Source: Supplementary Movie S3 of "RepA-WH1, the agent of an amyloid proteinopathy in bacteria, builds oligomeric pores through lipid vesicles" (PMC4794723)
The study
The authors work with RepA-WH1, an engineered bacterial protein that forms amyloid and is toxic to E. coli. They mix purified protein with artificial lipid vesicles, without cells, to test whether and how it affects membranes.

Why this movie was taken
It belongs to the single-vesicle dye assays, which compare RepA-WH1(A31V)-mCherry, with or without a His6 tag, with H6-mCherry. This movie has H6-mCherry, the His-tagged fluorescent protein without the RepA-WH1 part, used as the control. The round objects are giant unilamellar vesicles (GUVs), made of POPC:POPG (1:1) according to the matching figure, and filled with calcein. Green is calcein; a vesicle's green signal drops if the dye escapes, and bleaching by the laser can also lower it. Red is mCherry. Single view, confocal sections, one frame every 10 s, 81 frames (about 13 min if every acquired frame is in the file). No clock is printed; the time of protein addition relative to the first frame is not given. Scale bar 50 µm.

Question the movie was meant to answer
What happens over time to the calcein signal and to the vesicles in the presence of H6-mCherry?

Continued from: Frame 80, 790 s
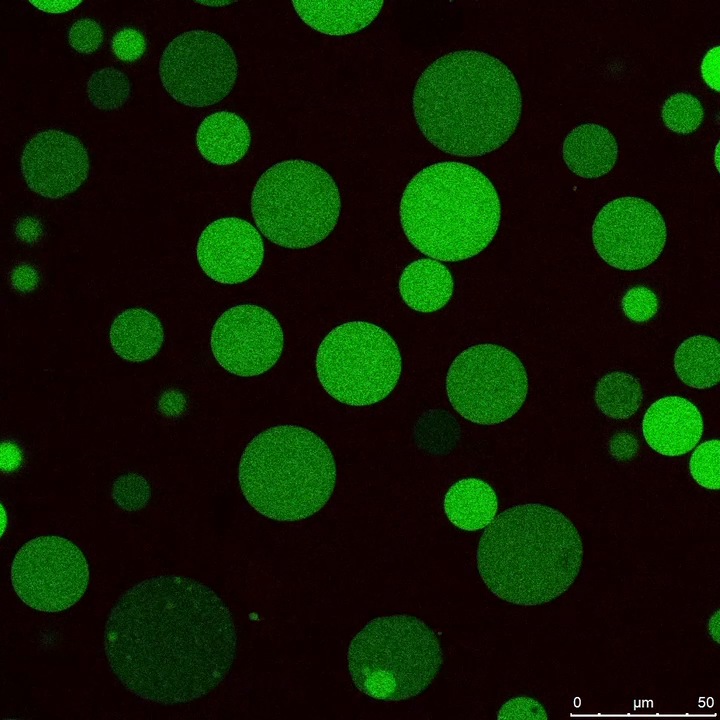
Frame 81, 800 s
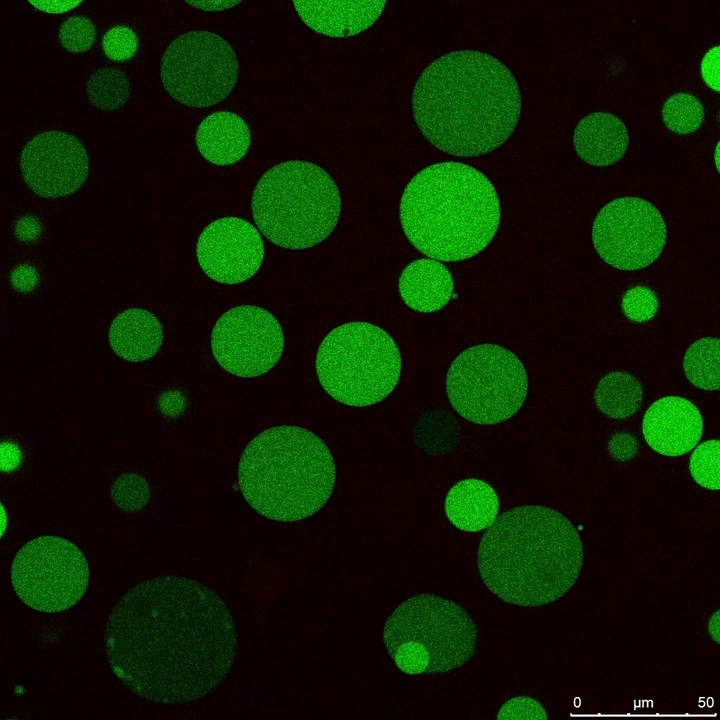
The large speckled vesicle ends the recording leaking: it has lost about 30% of its calcein in the last 30 s at nearly constant width, with bright sealed bodies inside. Most other vesicles still hold their dye.

The H6-mCherry bath falls again, and this exposes protein inside earlier leakers. The small vesicle that emptied beside the speckled one reappears in place as a disc brighter than the bath, its protein signal only slightly lower than before. Its membrane therefore survived, filled with H6-mCherry and now holds it for at least tens of seconds. The first leaker at the upper edge also sits at or above the local bath, while the second remains below it. Such retention means the bath is probably being diluted, because bleaching would dim inside and outside alike. Dilution or flow stress might have triggered the speckled vesicle's leak, but this is a guess.

The deformable host travels about another 15 µm and becomes more asymmetric without losing dye. Its bright inner disc now presses against the outline, with the two lumens still separate. H6-mCherry forms no rim.

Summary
Each giant vesicle is a cell-free compartment whose anionic POPC:POPG membrane, when sealed, keeps calcein inside and H6-mCherry outside. Most traceable vesicles stay loaded for all 800 s, typically within 10–20% of their starting level, while local flow probably makes them drift, touch and separate without fusing or sharing dye.

A few vesicles leak without bursting. A small one beside the large speckled vesicle empties between 220 and about 260 s. One at the upper edge starts in the same period, pauses from about 250 to 290 s and is nearly empty by 400 s. One at the upper left corner dims from about 320 s and is almost empty by 660 s. A second at the upper edge falls from 520 s and is faint by 590 s. The large speckled vesicle loses about 30% between 770 and 800 s. H6-mCherry then slowly enters the small vesicle and the two at the upper edge. Late in the movie, flow strengthens, a deformable host with a brighter inner vesicle drifts in without emptying, and the protein bath dims quickly. H6-mCherry never forms a visible rim on a membrane.

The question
With H6-mCherry present, calcein stays inside most vesicles and their membranes stay closed. The 0, 120, 340, 740 and 800 s frames show this for many of the same vesicles. Loss is rare and selective, in five vesicles against about 40 that can be followed throughout. Bleaching may explain the modest shared dimming, but not these losses.

The companion movies give the contrast: tagged RepA-WH1(A31V)-mCherry outlines the membranes from the first frame and many vesicles empty, and with the untagged protein most are empty within about 200 s. This control therefore supports RepA-WH1 as the main cause there, but it is not a zero-leak background. The time of protein addition is unknown and no protein-free sample is shown, so the five leaks cannot be assigned to protein, illumination or spontaneous failure. In α-synuclein work, anionic vesicles were unstable to adsorption of unrelated proteins (PMC3001441), although no adsorption is visible here.

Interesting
First, leaked vesicles admit H6-mCherry after calcein has gone. The first upper-edge leaker rises from nearly half the bath's protein signal at 440 s to about 80% at 740 s, and the second from about 40% at 590 s to 57%, while a sealed dim vesicle stays near a quarter or below. Lumens of the untagged RepA-WH1 movie fill late in the same order. Openings that slow large molecules, or that narrow with time, would explain this. Confidence in entry is fairly high, in pore size low. Inert dextrans of graded sizes would test it.

Second, the H6-mCherry bath falls slowly to 770 s, then by about 30% by 800 s. In that last step the small leaked vesicle keeps most of its protein and stands out brighter than the bath. Local dilution by flow is therefore more likely than bleaching for the late drop, and this membrane has probably resealed or become only slowly permeable. The slow earlier fall could be bleaching or adsorption. Tracking an inert dye in the bath would separate these.

Third, the large speckled vesicle starts leaking as flow and dilution begin, while its inner bodies stay bright. The bodies are probably enclosed, sealed vesicles. A link between dilution, osmotic or flow stress and the leak is only a guess; controlled buffer exchange at matched osmolarity would test it.

